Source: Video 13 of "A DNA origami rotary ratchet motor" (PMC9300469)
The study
The authors build a cell-free rotary device from DNA origami (pedestal, triangular platform with obstacles, 550-nm rotor arm on a pivot), fix it to a coverslip and track the arm by TIRF microscopy with and without a non-rotating alternating (AC) electric field.

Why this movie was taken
It tests a variant with a torsional spring, a single-stranded DNA loop joining pedestal and rotor arm at the pivot, through two cycles of AC field on and off. Left: raw fluorescence of one particle (grey; dyes label the arm tip), with a yellow cross at the tracked tip position and text giving the field state; any further wording there is the authors' interpretation. Right: cumulative angular displacement (degrees) against frame number; dashed vertical lines presumably mark field switches. Recorded at 250 frames per second, 14,000 frames, 56 s; the caption says every second frame was exported, but the file's frame count suggests every third. No scale bar; field voltage and frequency not stated for this movie.

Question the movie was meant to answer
How does the arm's angle change over time with the field on and off when a spring is attached?

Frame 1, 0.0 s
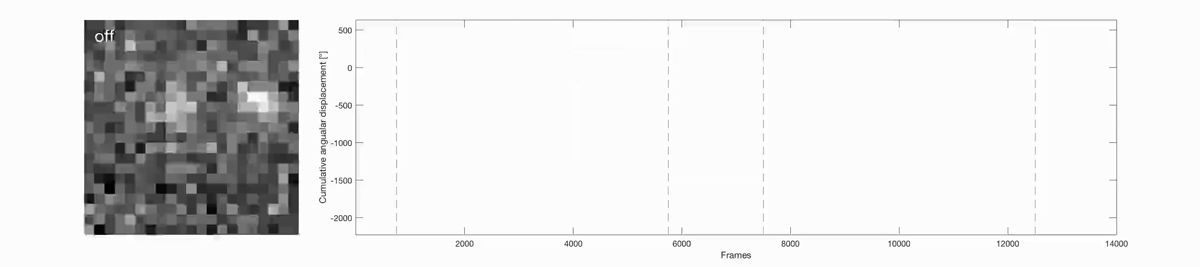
This is a single cell-free motor folded from DNA. A pedestal fixed to the coverslip carries a triangular platform, and a 550-nm rotor arm turns on a pivot above it. The arm is driven by thermal collisions with water, while the platform's obstacles make some angles easier to occupy than others. At equilibrium such an arm can hop between these angles but cannot favour one direction on average. In the spring-free motors, an AC field that does not itself rotate tilts this landscape back and forth, so random steps can be rectified into net rotation, a Brownian ratchet.

Here a single-stranded DNA loop also joins pedestal and arm. Turning should wind it, reducing its conformational freedom and building a restoring torque. The test is whether the driven arm can store energy in the spring and whether the spring unwinds it when the drive stops. If the dashed lines mark switches, the field comes on for about 20 s twice, from roughly 3 s and 30 s.

The motor is now undriven: the label reads "off" and no displacement has been plotted. Two patches of dye signal stand above the noise, the more compact one brighter; without a tracking cross, I can't say which is the arm tip, and one frame cannot show thermal motion or spring tension.

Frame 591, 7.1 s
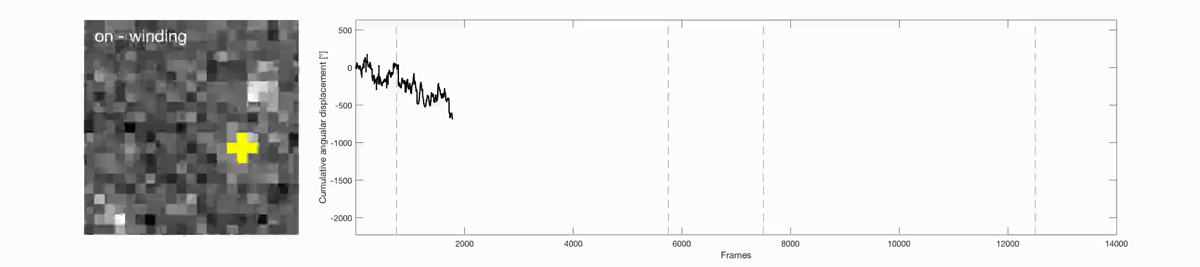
With its spring apparently still slack, the undriven arm wanders thermally, covering roughly 450° in both directions but returning near 0° by about 3 s. A stiffly strained loop would probably have confined it more tightly. Once the AC field comes on, the arm begins a net turn in the negative direction, reaching about −680° at 7.1 s, nearly two turns in 4 s. Progress is uneven, with drops separated by stalls and backward excursions of 200–300°, as expected if the field biases thermal hops over the obstacles rather than dragging the arm round.

The descent exceeds the earlier wandering, but it is a short record. "Winding" is the authors' label: loop tension isn't seen directly, and no sustained slowing yet reveals an opposing torque. The tracked tip changes position while the compact bright patch stays put, so that patch is probably a separate stationary emitter, and the fainter patch was probably the tip at the start.

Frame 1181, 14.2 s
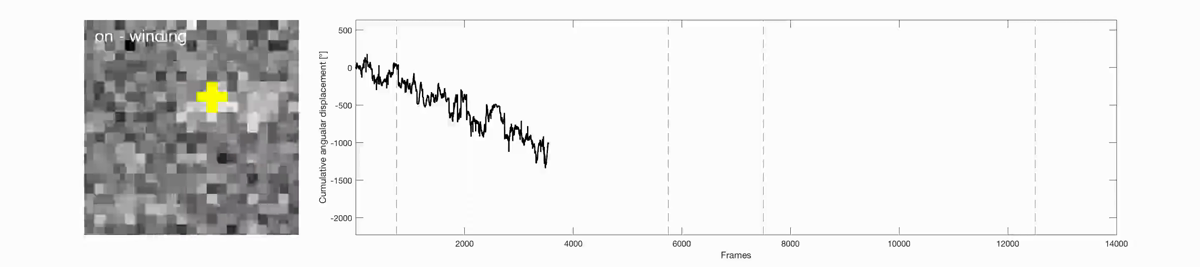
The driven arm keeps ratcheting in the negative direction against increasingly large reversals. It ends near −1000°, almost three turns, after briefly reaching about −1330°. Its successive low points deepen, from roughly −900° to −1100° to −1330°, but between them it swings back by 300–400°, the clearest swing being from −900° to −500° between about 9.5 and 10.5 s. My earlier "two turns in 4 s" overstated the pace, because −680° was a transient low from which the arm soon rebounded. Since the field came on, the average is nearer a quarter turn per second.

The larger rebounds could mean that a tightening loop now helps the arm hop backward over obstacles. Thermal slips alone could also produce them, and tracking errors on this dim tip might exaggerate some. Since each rebound is recovered and the overall descent has not clearly slowed, the drive still outweighs any restoring torque. Stored energy therefore remains an inference until the field is removed.

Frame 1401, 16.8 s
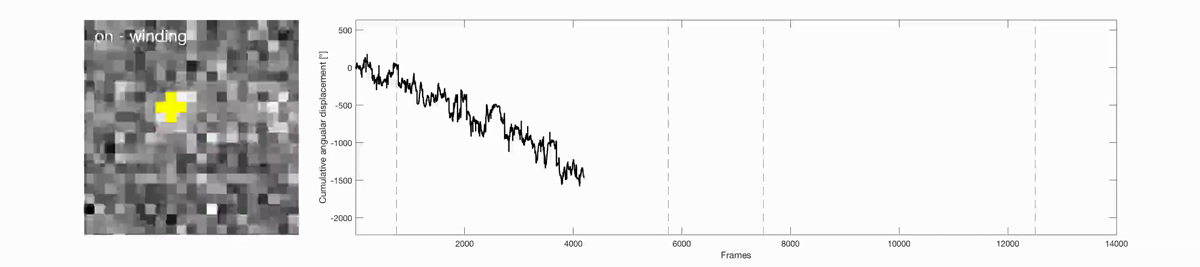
The arm advances another turn or so and then holds at about four turns from its start. It hovers near −1000° until about 14.8 s, drops some 500° within roughly half a second, and then fluctuates between about −1250° and −1570°, ending near −1470°. The tip crosses to the opposite side of the platform during the drop and afterwards returns close to where it had been, as expected if the arm had really gone round once more.

A fast passage followed by dwelling fits a biased thermal ratchet: the field makes forward hops likelier, but each still waits for a favourable fluctuation. The last 1.5 s bring little net progress, with successive lows stopping near the same angle. Growing loop tension could cause that, but the arm stalled similarly earlier. The average since the field came on, about 0.3 turns per second, has not fallen, so any torque from the wound loop is probably still smaller than the drive.

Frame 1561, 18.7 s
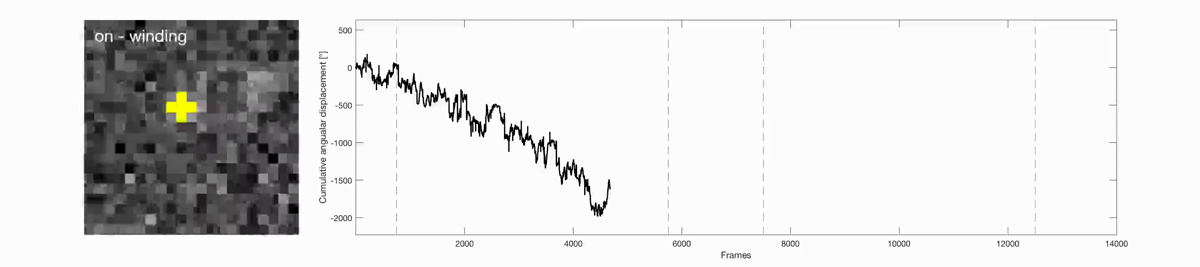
The driven arm winds to its deepest point yet, about 5.5 turns from its start, then gives most of that gain back. It drops from near −1470° to about −1900° by 17.5 s, so the stall at −1570° was not a limit set by the loop. It holds between roughly −1800° and −1980° for just under a second, then rebounds to about −1500° and ends near −1600°. The tip leaves its flank during the drop, is found at the top and on the opposite side while the arm is deepest, and is back near its first flank at the end. That fits a real reversal, although these sightings are too sparse to trace the path and tracking briefly drops out.

Backward slipping of more than a turn with the field on is what a tightened loop might cause, by helping the arm hop back over obstacles. However, a chance run of thermal hops could do the same, and an earlier rebound, near 14 s, was of similar size. Net gain here is only about a third of a turn, too brief a lull to show drive and spring torque balancing.

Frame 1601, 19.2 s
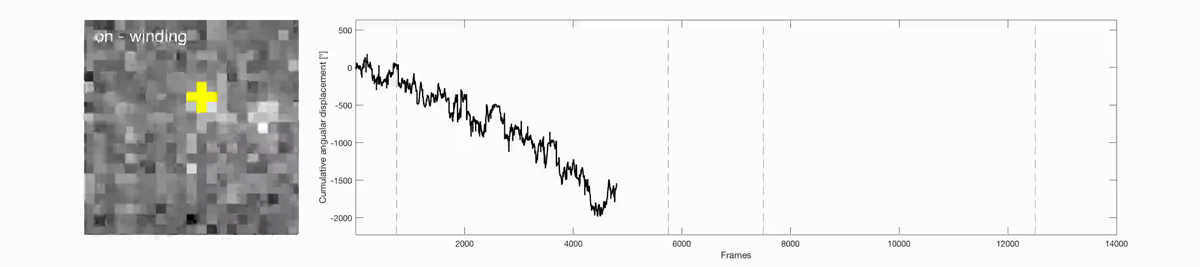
The driven arm neither rewinds to its deepest point nor keeps unwinding. It swings back and forth between roughly −1500° and −1800° and ends near −1550°, a little over four turns from its start. The tip visits the top, one flank and the bottom of the platform, returns to that flank and ends near the top again, so the arm is hopping freely and is not stuck behind one obstacle. Twice the tracking cross is missing while a patch of dye signal stands out on that flank, where the tip was also tracked, so these look like tracking gaps rather than loss of the arm.

The rebound from about −1980° has therefore stopped short of a full unwinding, probably because the field still biases hops in the winding direction. A tightened loop could be cancelling much of that bias, but half a second without net progress also fits a chance stall like the earlier ones. A longer plateau before switch-off would favour torque balance.

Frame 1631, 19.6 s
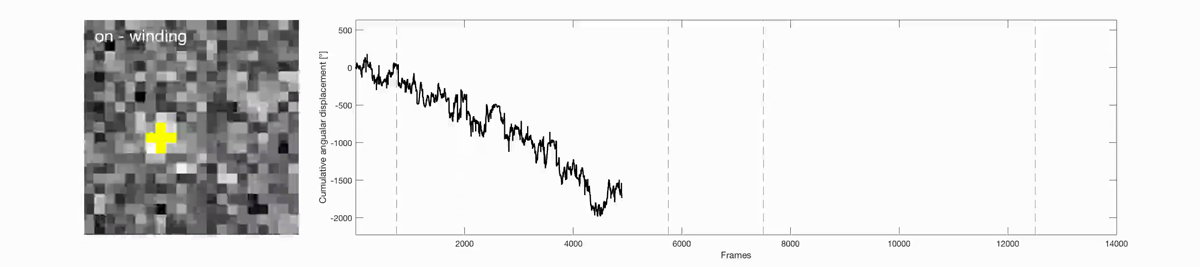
The driven arm keeps fluctuating over the same range, roughly −1500° to −1750°, without renewed winding or further unwinding. It first hovers near −1550°, then makes swings of about 200° and ends near −1700°, some 4.7 turns from its start. That last shift is in the winding direction but no larger than the swings around it, so I would not yet call it recovery. The tip moves from the top of the platform to one flank and then appears on the other side, showing that the arm still crosses obstacles freely. One brief tracking gap and the dim signal leave its exact path between those positions uncertain.

The arm has now spent about a second without returning to its earlier low near −1980°. A strained loop offsetting the field's bias would fit, but so would ordinary thermal back-and-forth, and earlier stalls lasted as long. Only the arm's behaviour after switch-off can separate these.

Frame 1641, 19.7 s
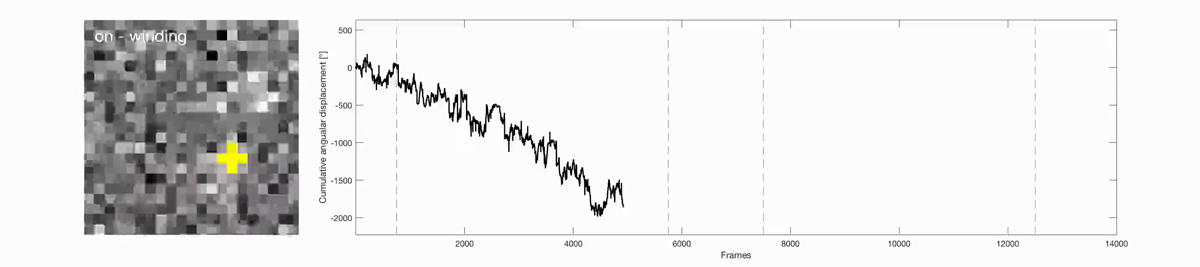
The driven arm breaks out of its recent range and resumes net movement in the winding direction. Within about a tenth of a second it goes from near −1700° to about −1850°, a little over five turns from its start. The tip moves across to the opposite side of the platform, as expected for a step of well over a third of a turn, although the dye signal there is weak.

The step joins the shift that ended the last interval, so the arm has now recovered more than half of what it lost in the rebound from about −1980°. The field is therefore probably still biasing hops over the obstacles, and the pause near −1500° to −1750° looks less like a fixed balance between drive and spring. A wound loop could still be opposing each step, but the arm has not yet passed its earlier low, and thermal swings of this size have often reversed.

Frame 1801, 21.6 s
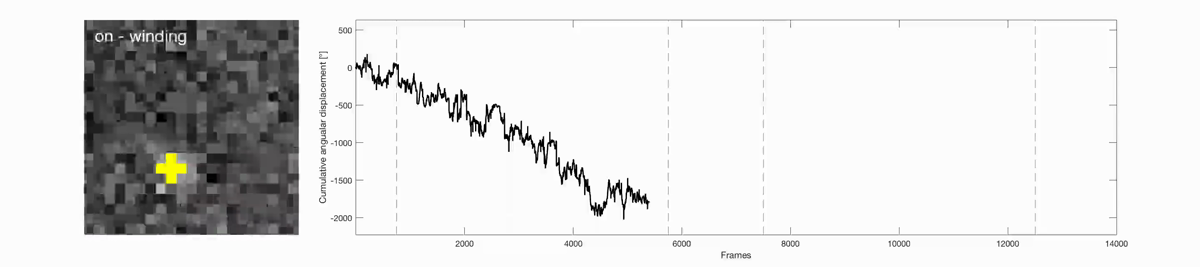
The driven arm fails to turn its last advance into lasting winding. Just after 19.7 s it dips to about −2020°, barely past its earlier low, then recoils within a few tenths of a second to near −1500°. It drifts back and from about 20.5 s mostly fluctuates between −1650° and −1870°, ending near −1780°, just under five turns from its start. Over the last second the tip moves along one flank and the adjoining bottom of the platform, so its hops continue over a narrower range of angles.

Since first nearing −1980°, the arm has gained essentially nothing in almost 4 s, longer than its earlier stalls. My last note therefore discounted a balance too soon: two recoils from almost the same angle and this plateau suggest that the wound loop's torque now roughly cancels the field's bias. Obstacle trapping or weakened drive could also stall it, so switch-off, apparently near 23 s, remains the test of stored energy.

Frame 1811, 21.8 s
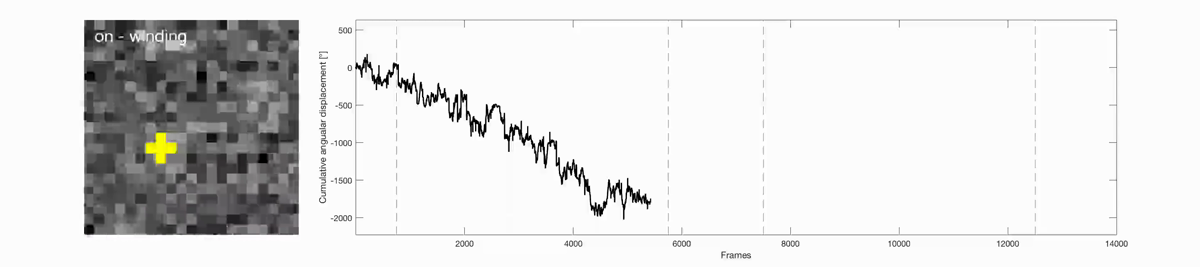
The driven arm makes no lasting net progress. It hovers near −1780°, just under five turns from its start, then ends with a small swing in the unwinding direction to about −1700°; it sets no new low and makes no large recoil. The tip shifts only a short way, from the bottom of the platform onto the adjoining flank, in the sense expected for that swing, and both positions lie within the range it has been exploring for the last second. That is ordinary thermal movement, perhaps within one well or between neighbouring ones, and the dim dye signal adds some tracking uncertainty.

A fifth of a second is too short to tell a balance between field bias and loop torque from a chance dwell. It simply extends the plateau, leaving the balance plausible but not shown. The field is still on, so any energy stored in the loop remains untested until switch-off, about a second away if the next dashed line marks it.

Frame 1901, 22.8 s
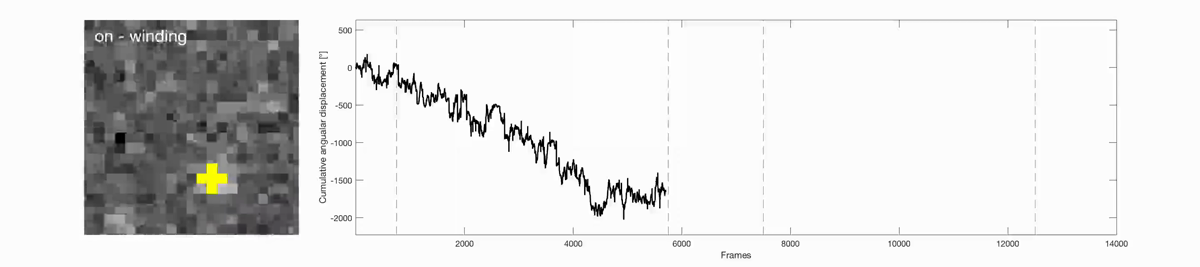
With the field still on, the arm makes two slips back that the drive only partly recovers, and ends near −1670°, about 4.6 turns from its start. From roughly −1800°, it recoils to about −1400° by 22.2 s, the furthest back it has come since it began its drop to −1980°. Within about 0.2 s it winds all the way back to around −1860°, then slips again to about −1530° by 22.6 s before winding on once more. The tip is found mostly along the bottom of the platform and the adjoining flank, but these sightings are too sparse to confirm the recoil's path by eye.

The arm has now fluctuated around a similar angle for over 5 s, with excursions bounded on both sides. This strengthens the case that the field's bias and the wound loop's torque nearly cancel, leaving thermal hops to carry the arm either way. A weakening drive could also stop the winding, though, and the slow swings leave few independent fluctuations to average. If the dashed line marks switch-off, the direct test of stored energy is about 0.2 s away.

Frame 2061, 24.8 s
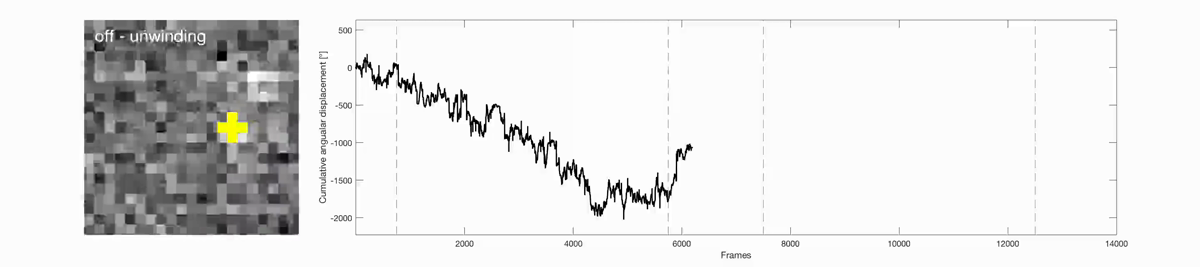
With the field switched off, the arm turns back in the unwinding direction, as expected if the wound loop had stored elastic energy. After switch-off near 23 s it stays close to −1700° for a few tenths of a second, then rises to about −1100° by 23.8 s. That is more than one and a half turns in under a second, much faster than the average winding rate. The tip alternates between the bottom and top of the platform, consistent with large rotations.

The arm then fluctuates between about −1200° and −1030°, ending near −1070°, still about three turns wound. The torque probably falls as the loop relaxes, so obstacles may again make the arm wait for thermal hops.

This rewind exceeds the initial undriven wandering and favours torque balance over a merely weakened drive during the plateau. Yet recoils of about 500° also occurred with the field on, so one burst is not decisive; continued return toward 0° would be stronger evidence.

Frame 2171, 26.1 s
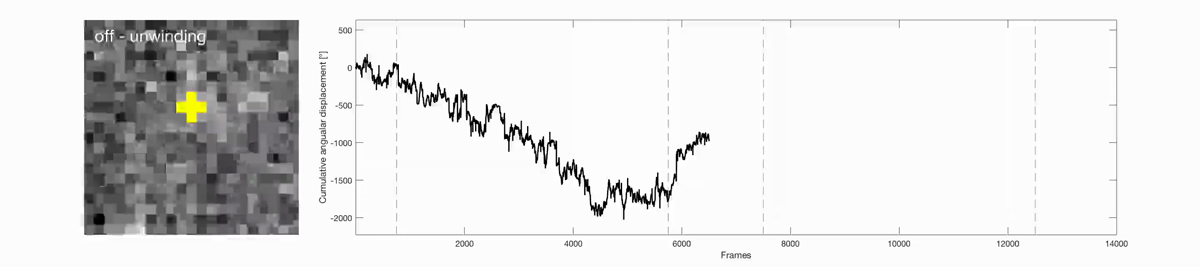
The undriven arm keeps creeping in the unwinding direction, much more slowly than in its first burst. It moves from about −1070° to between roughly −870° and −980°, gaining one to two hundred degrees in 1.3 s and ending near −950°, a little over 2.6 turns from its start. The tip is tracked along the lower part of the platform, then near its top from 25.6 s, so the arm is still changing position and is not stuck. At about 25.4 s the tracker marks the bottom while a stronger dye patch lies near the top, so some of the fast swings may be tracking errors.

A slowing return fits a loop whose torque falls as it loses turns, leaving a weaker bias on thermal hops over the obstacles. The latest gain alone is no larger than thermal wandering, but it adds to the earlier rewind without rewinding back toward −1700°. Any remaining tension is still inferred, and full return to 0° has not occurred.

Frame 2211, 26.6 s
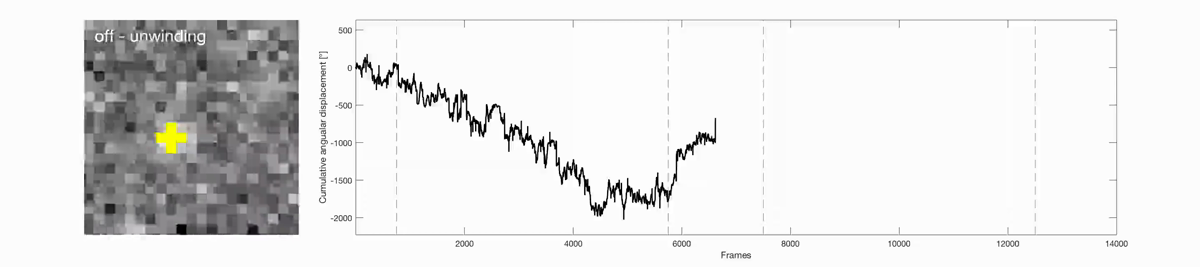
The undriven arm first pauses in its return, then shows a possible sudden jump toward unwinding. Until about 26.4 s it stays between roughly −900° and −1000° while the tip moves back and forth between the top of the platform and one flank. It is therefore probably hopping thermally among nearby wells, with too little remaining loop torque to carry it steadily past the obstacles.

The trace then spikes to about −680°, nearly a full turn less wound than −1000°. That would be its least-wound angle since the field went off. The tip ends on the same flank it occupied near −1000° at 26.3 s, so its position fits either almost a full unwinding turn or a short step back. With such dim dye, the tracker could also have counted the passage in the wrong direction.

If the new level holds, it would extend the spring-driven return; if the trace falls straight back, it was a brief thermal excursion or a tracking error.

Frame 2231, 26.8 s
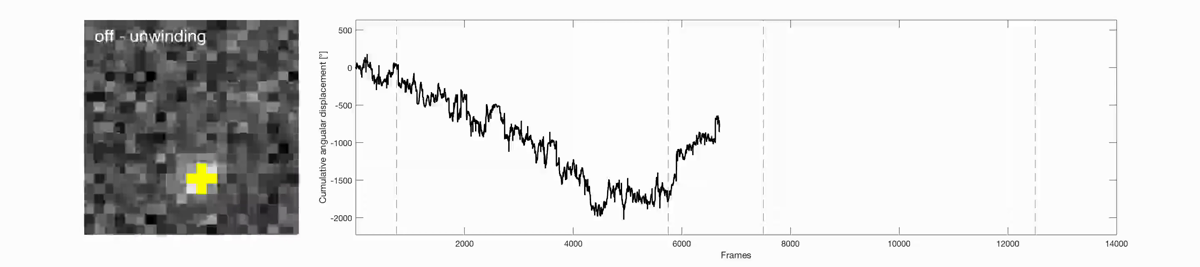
The undriven arm's jump toward unwinding outlasts a single-frame spike: it dwells near −650° to −750° for about a tenth of a second, then dips to about −850°. During the dwell the tip stays on one flank of the platform, then moves to the bottom, where the dye signal is clearer. That move fits the dip of one to two hundred degrees, so the arm probably made an ordinary thermal hop in the winding direction.

Even at −850° the arm is slightly less wound than in its pause near −900° to −1000°, as expected if a partly wound loop still favours unwinding hops while leaving backward ones possible. My last note made persistence too strong a test: if the tracker counted the fast passage the wrong way, the whole-turn error would stay in the cumulative angle. The new level therefore supports further spring-driven return only weakly, and the arm remains about two turns or slightly more from its start.

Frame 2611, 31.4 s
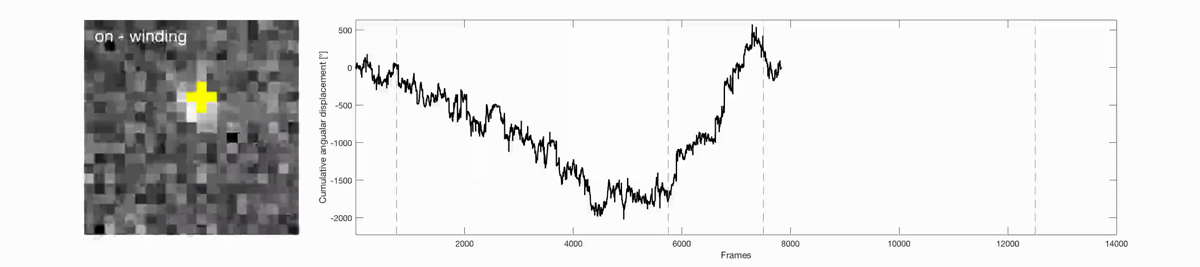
The wound motor returns all the way to its starting angle with the field off, the stronger evidence for stored elastic energy I had asked for. From about −850° the arm unwinds to around −200° by 27.2 s, reaches 0° near 28 s, hovers there for half a second and peaks near +570° at about 29.2 s. Since switch-off it has turned back about six turns, far beyond its initial undriven wandering, and the tip is tracked at the top, flank and bottom of the platform. The earlier slow stretch was therefore probably obstacle trapping; I was wrong to infer that too little torque remained.

Momentum cannot explain passing 0°, because water damps an arm this small almost instantly. The loop's rest angle may differ from the arbitrary zero, or thermal motion or a miscounted turn may contribute.

The arm was already slipping from its peak when the field returned at 30 s. Within about 0.4 s of switch-on it drops to around −150°, roughly a turn in the winding direction, then stalls and ends near 0°. The drop may be a prompt response to the drive, but thermal swings have been nearly as large, so it is too brief to show renewed winding.

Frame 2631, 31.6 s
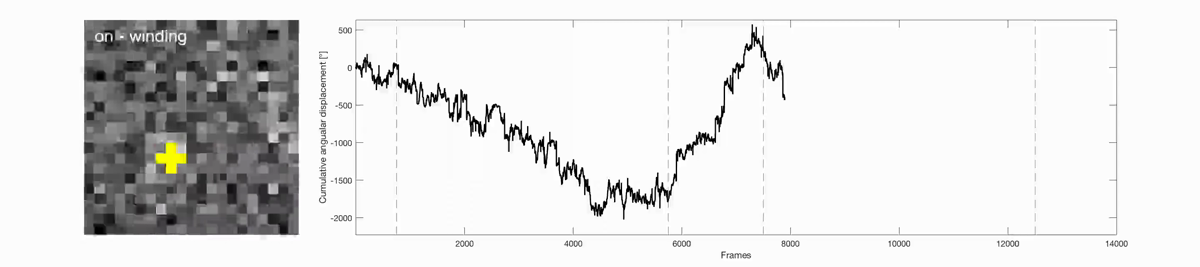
The re-driven arm appears to make nearly a full turn in the winding direction, its first clear gain since the field returned. From near 0° it slips to roughly −80°, plunges to about −390° within less than a tenth of a second, then holds near −420°, below the −150° dip of the last interval. The tip goes from the top of the platform to the lower part of one flank, and just before and after the drop it sits at almost the same spot there, as a whole turn would predict. A tip that barely moved while the tracker miscounted one lap would look the same, and the dye is too dim to show the passage itself.

If real, the jump fits a fast run of field-biased hops with little opposing torque from a loop that has largely relaxed. The arm has moved about 1.8 turns negative since switch-on, but it was already falling before then, so sustained descent is still needed to show renewed driving.

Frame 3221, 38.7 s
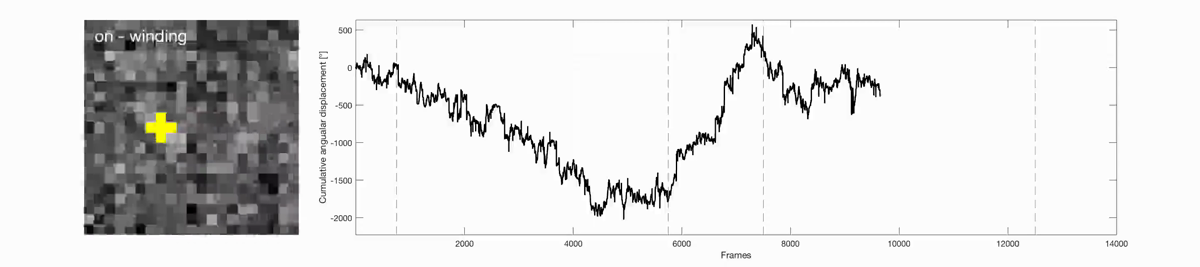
The re-driven arm fails to keep winding. It gives back part of its jump to about −420°, lying near −250° by 32 s, and then deepens to near −680° by 33.3 s before recoiling to around −50° by 34 s. From there it mostly fluctuates between 0° and −400°, apart from a brief plunge to about −620° and back near 36.5 s, and ends around −340°. The tip is tracked on both flanks and at the top and bottom of the platform, so the arm still crosses obstacles and is not stuck.

Over 7 s there is essentially no net winding, whereas the first drive carried the arm through these same angles in about 4 s. A loop this little wound should offer little resistance, unless its rest angle lies well toward the +570° overshoot. A weaker bias, or a long run of opposing thermal hops, is therefore more likely than torque balance. This also weakens my reading of the first plateau: stalling alone doesn't show balance, though the large unwinding after switch-off still supports stored energy.

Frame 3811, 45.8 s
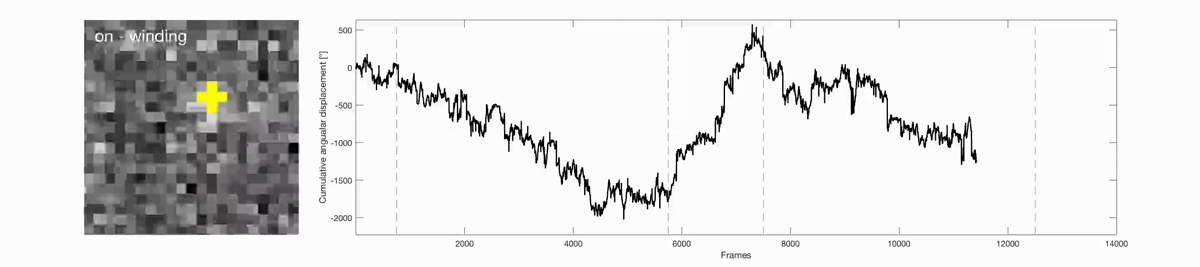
The re-driven arm resumes winding, giving the sustained descent the second cycle had lacked. It drops from roughly −350° to below −800° at about 39 s, recovers to near −650°, then creeps to around −950° by 44.6 s. A dip to about −1300° and a rebound to near −650° follow, before it ends near −1250°, about 3.5 turns from its start. The tip is found at the top, bottom and both flanks of the platform, as expected for repeated passage over the obstacles. Its dye is dim and tracking drops out at times, so some fast swings may be miscounted.

Averaged since the field returned, winding is again about a quarter turn per second, close to the first drive. The preceding 7 s stall therefore needn't mean a persistently weaker bias, as I suggested; obstacle trapping or opposing thermal hops could have interrupted the ratchet. The latest 600° swings are consistent with loop recoil but do not demonstrate it. Switch-off, apparently at 50 s, can test whether this winding also stored energy.

